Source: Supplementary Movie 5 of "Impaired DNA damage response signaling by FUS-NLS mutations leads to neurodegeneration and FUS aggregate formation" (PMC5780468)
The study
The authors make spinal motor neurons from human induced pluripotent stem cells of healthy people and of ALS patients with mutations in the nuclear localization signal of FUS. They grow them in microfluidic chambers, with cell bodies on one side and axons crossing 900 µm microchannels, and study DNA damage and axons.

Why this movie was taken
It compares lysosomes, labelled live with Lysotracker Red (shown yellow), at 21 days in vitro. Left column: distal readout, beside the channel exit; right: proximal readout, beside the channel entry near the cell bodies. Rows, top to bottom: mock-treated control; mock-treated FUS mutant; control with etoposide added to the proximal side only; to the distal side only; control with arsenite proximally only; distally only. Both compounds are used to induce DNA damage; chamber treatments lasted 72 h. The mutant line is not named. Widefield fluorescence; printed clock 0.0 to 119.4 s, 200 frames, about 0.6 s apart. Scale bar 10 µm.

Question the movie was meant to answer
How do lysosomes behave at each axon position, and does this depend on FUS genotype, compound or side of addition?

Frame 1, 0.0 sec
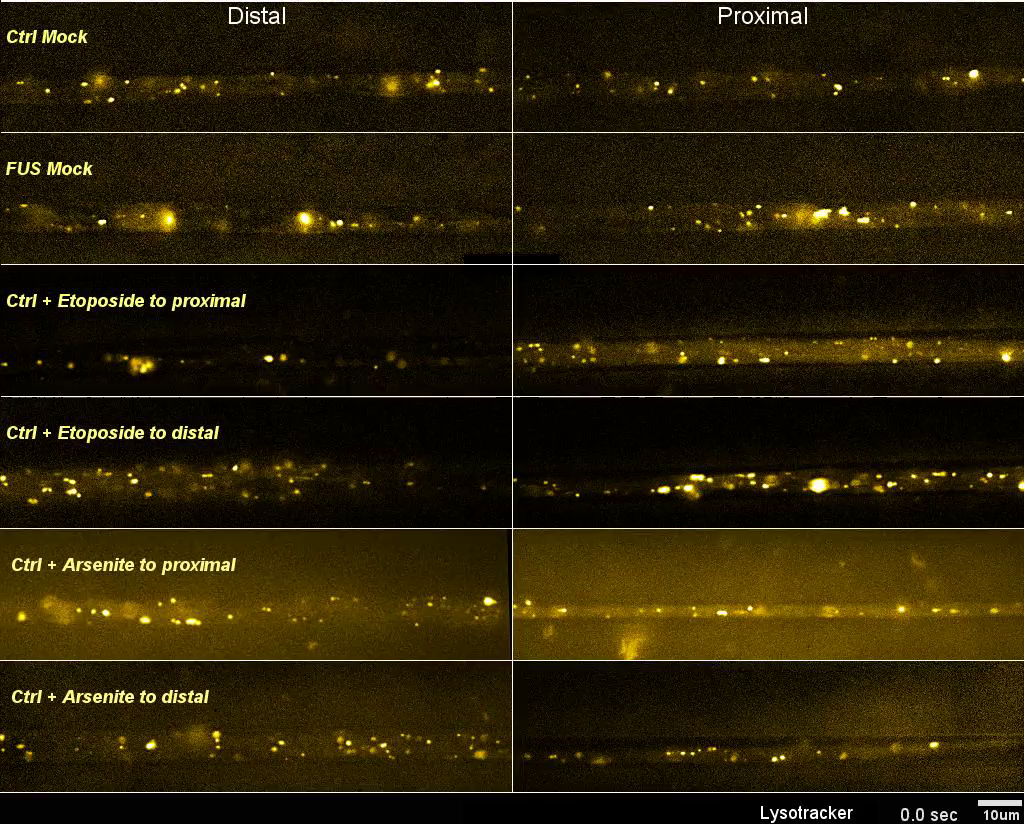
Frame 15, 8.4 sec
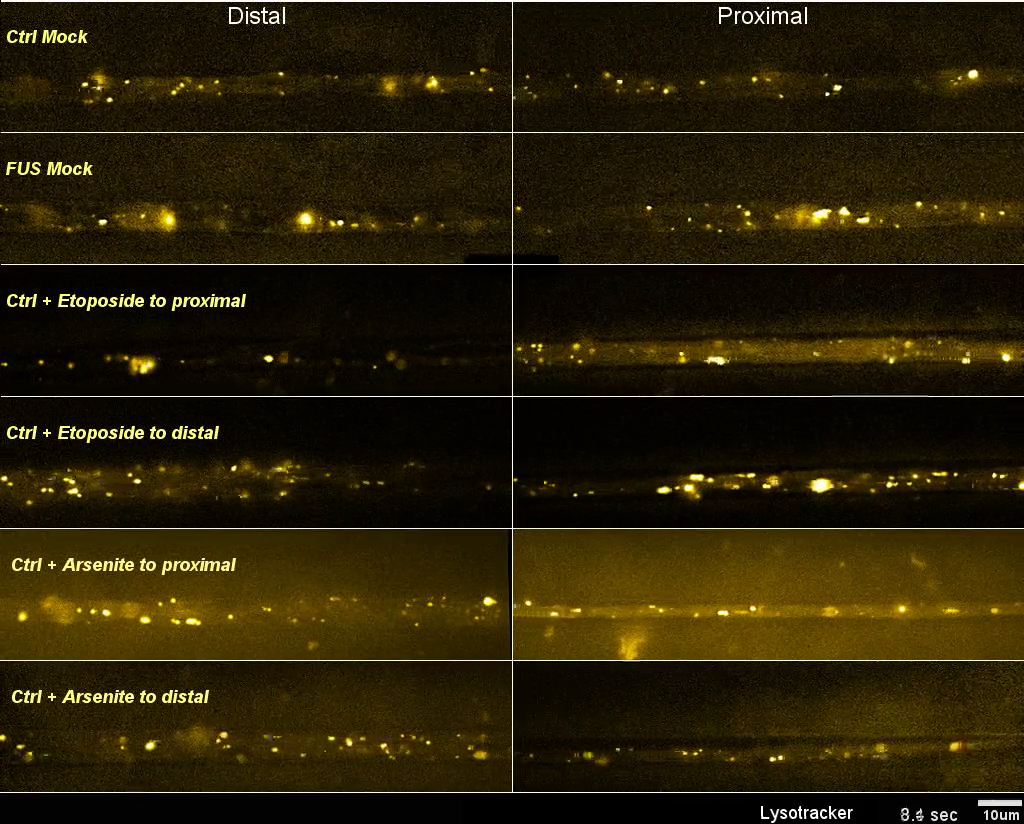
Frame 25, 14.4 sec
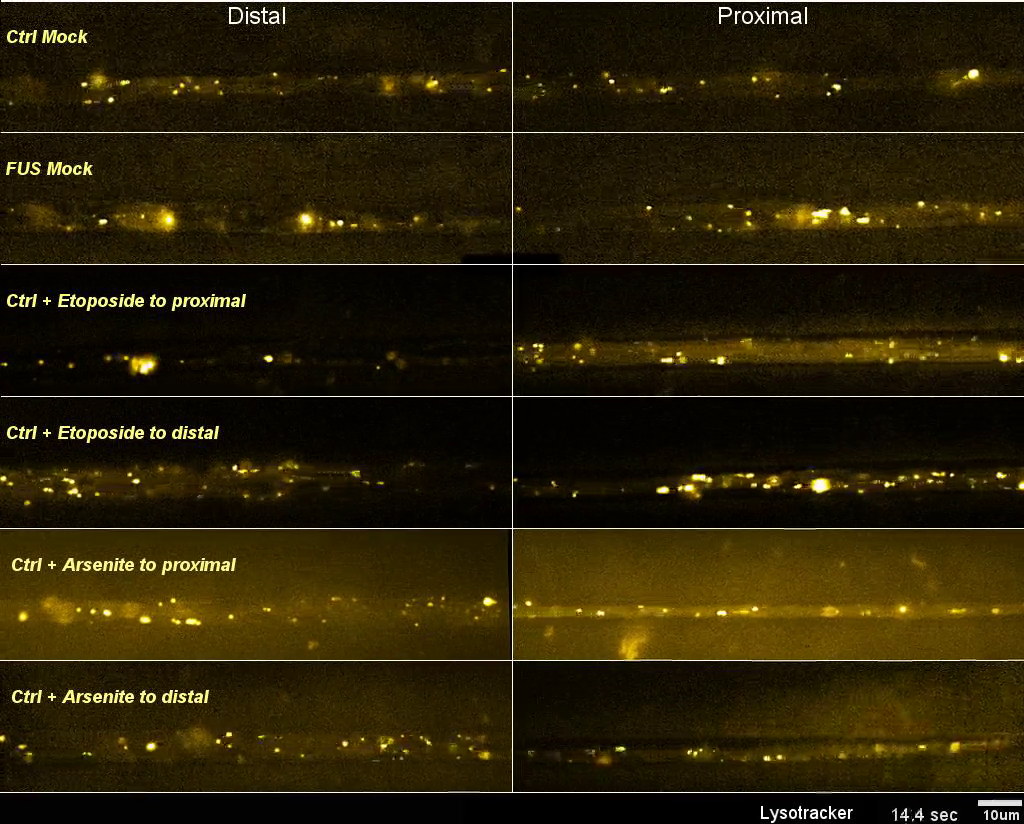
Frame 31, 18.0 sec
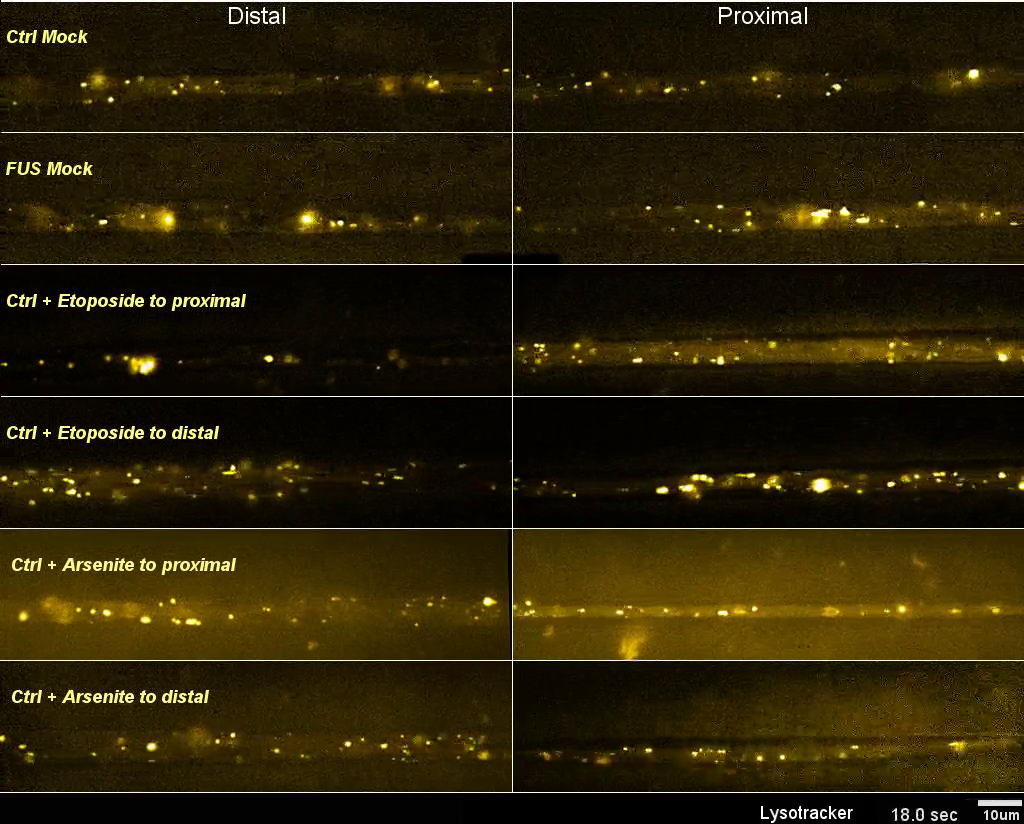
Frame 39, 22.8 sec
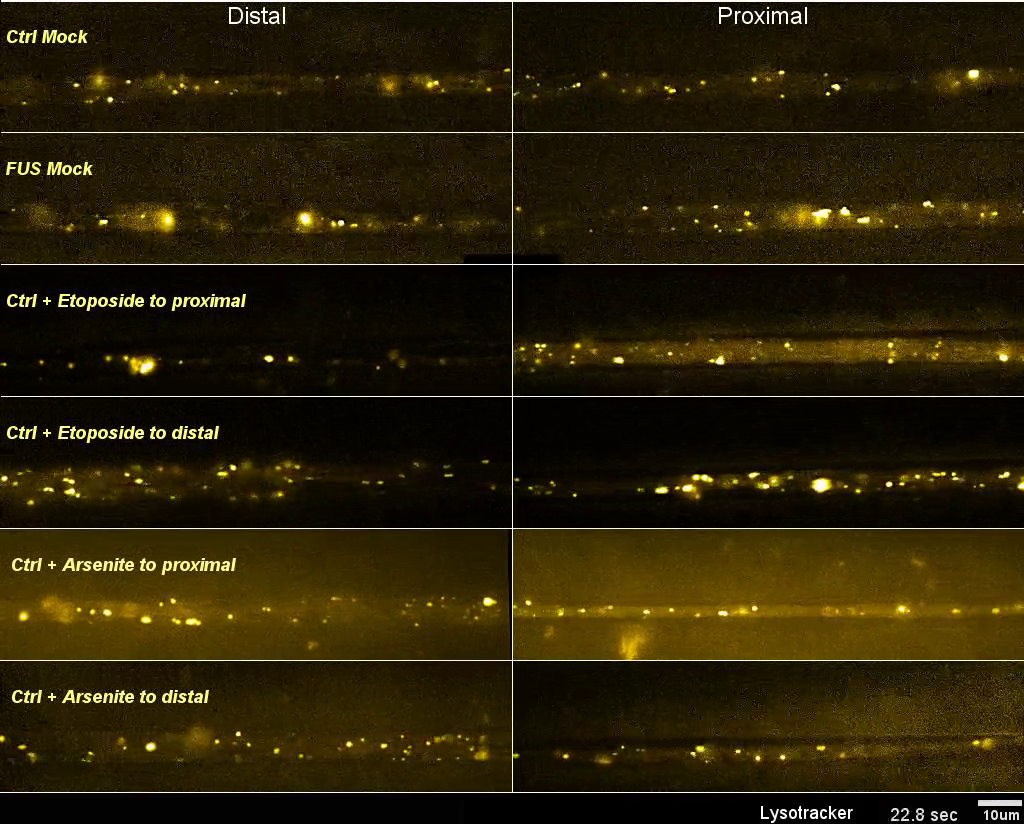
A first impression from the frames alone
Lysosomes are nearly arrested only in the distal segment, while traffic near the exposed somata stays at or above control. Seen: distal puncta hold their places for the whole 119.4 s after either proximal drug, and the large distal FUS bodies do too, while cargoes near the same somata run tens of µm. The notes' 6 s decorrelation is 0.03, 0.07 and 0.11 distally against 0.33 in control. Distal addition leaves the distal axon at control level. Two unlike compounds and a mutation therefore share one spatial pattern, and the exposed compartment is not the failing one. Inference: a soma-derived, distance-dependent failure such as energy, motor supply or regulation. The movie shows neither DNA damage nor a cause, and has one channel per condition.

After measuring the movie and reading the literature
Cell-body drugs stop lysosomes far down axons
Drugs given only to nerve cell bodies nearly stop lysosomes at the far end of the axon while they keep moving near the cell body, as in untreated FUS-mutant axons; the paper already reports this, but its movie row for etoposide on the far end is the same recording that another of its movies labels simply as control.

Lysosomes normally shuttle along motor axons. Movie 5 asks whether damage at the cell body or at the axon end stops them. Two limits come first. The cause cannot be tested: no movie opened shows DNA damage or ATP, and only two positions were filmed. And one supporting row fails: both 'Ctrl + Etoposide to distal' panels are, frame for frame, the 'Ctrl' lysosome row of Movie 3 (0.98-0.99 at matched frames, 0.44-0.80 at mismatched, at most 0.47 for unrelated panels). The Fig. 4d control projection looks the same. Which label is right is unknown; a file mix-up is the simplest reading.

The rest of the pattern is real. In control axons 13% of 6 s windows contain a move above 2 µm distally and 15% proximally. Distally this falls to 0.9% in FUS, 1.3% after proximal etoposide and 0.0% after proximal arsenite, while their proximal windows keep 9%, 23% and 19%, under every tracking setting tried. Near-soma traffic is at or above control in 2 of 3 rows; the FUS channel is below it.

It recurs. Counting each recording once, 6 of 6 distal lysosome recordings expected to be still are still, and 7 of 8 expected to move do so. The exception, a FUS axon with proximal DNA-PK inhibitor, is plotted as rescued but barely moves in Movie 9. For mitochondria the split is 5 of 5 and 7 of 7. These are the authors' chosen examples, one channel each.

The paper reports all of it: distal arrest with normal proximal motility in FUS, mimicked by proximal but not distal etoposide or arsenite. Supplementary Figs 3-5 plot it for etoposide in 3 of 3 control lines, Fig. 6 for arsenite in one line, and Figs 7-9 for 3 of 3 mutant lines. These plots may rest on other recordings, so the shared row does not overturn the published result; Movie 4 mitochondria also move after distal etoposide. The authors argue the drug cannot reach the distal axon. The same group later described a gradient worsening with distance from the soma.

A soma-dependent remote failure is the best reading (about 75%). That nuclear DNA damage is the signal, and whether energy or motors fail, is inference: distal mitochondria lose potential, yet a later paper says no axon-specific ATP difference has been detected. The biology is already published; only the shared recording is worth passing on.

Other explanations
1. General soma toxicity or early dying back, rather than DNA damage specifically (about 15% as the whole cause; it would also be soma-derived). For: swollen still bodies in FUS distal axons; distal swelling and fragmentation beyond 21 DIV; arsenite is a broad oxidant (established knowledge). Against: proximal traffic continues. No viability test in the movie.
2. Distal energy failure as the immediate step (about 40%, a mechanism within the best explanation, not an alternative to it). For: distal JC-1 loss in the same conditions; distal oligomycin arrests distal traffic. Against: a later paper says no axon-specific ATP difference has yet been detected in FUS motor neurons. Untested here.
3. Drift, focus, freeze or codec artefact (<3%). Against: same clock and file, other panels move, little drift, stable over settings.
4. Choice of channels, or dying distal axons in the chosen panels (about 5%). Against: 6 of 6 lysosome and 5 of 5 mitochondrial recordings, box plots per line. The authors chose these examples, so not excluded.
5. Direct drug action on the axon (about 3%). Against: distal arsenite leaves motion; distal etoposide leaves mitochondria moving (0.047 against 0.057), in a Movie 4 row that matches neither Movie 3 nor Movie 8. For lysosomes the distal-etoposide row cannot test it.

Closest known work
Nearest: PMC5780468, the source (opened): same finding, same interpretation. Nothing biological is left as new. 
PMC6233479 (Pal 2018, opened): same chambers and dyes; FUS distal-only defect; proximal PARP1 inhibitor mimics it, distal does not; calls it a gradient phenotype deteriorating with distance from the soma. Differs: no etoposide or arsenite in the passages read; TDP-43 mutants have a global defect. 
PMC13484514 (opened): cites the source for distal axonopathy; no compartment-specific ATP difference detected; link from nuclear damage to axon not understood. Differs: transcriptome. 
PMC7817838 (opened): axon-only cisplatin damages mitochondrial DNA and degenerates those axons; local, not remote. 
PMC5636840, PMC7957795, PMC10252208: search abstracts only, not opened. 
Left over: the shared recording under two labels, a record-keeping point; no correction found, search not exhaustive.

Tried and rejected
Drift, bleaching, saturation, frozen frames: rejected. Dependence on tracking settings: rejected. Movies 5/9 and 4/8 mock rows as replicates: rejected, same recordings. Reuse of Movie 4 drug rows or of Movie 3 JC-1 rows: none found (best match 0.5). Boundary along the 900 µm channel: not testable. Correction notice: none found in one title search and a full-text search; not exhaustive. A reuse script failed on a syntax error.
Measurements against the reading: FUS proximal below control; distal arsenite somewhat below control distally; Movie 9 DNA-PK inhibitor distal lysosomes 0.021 although labelled and plotted as rescue, in a dense panel where tracking is weaker; its mitochondria move (0.043).

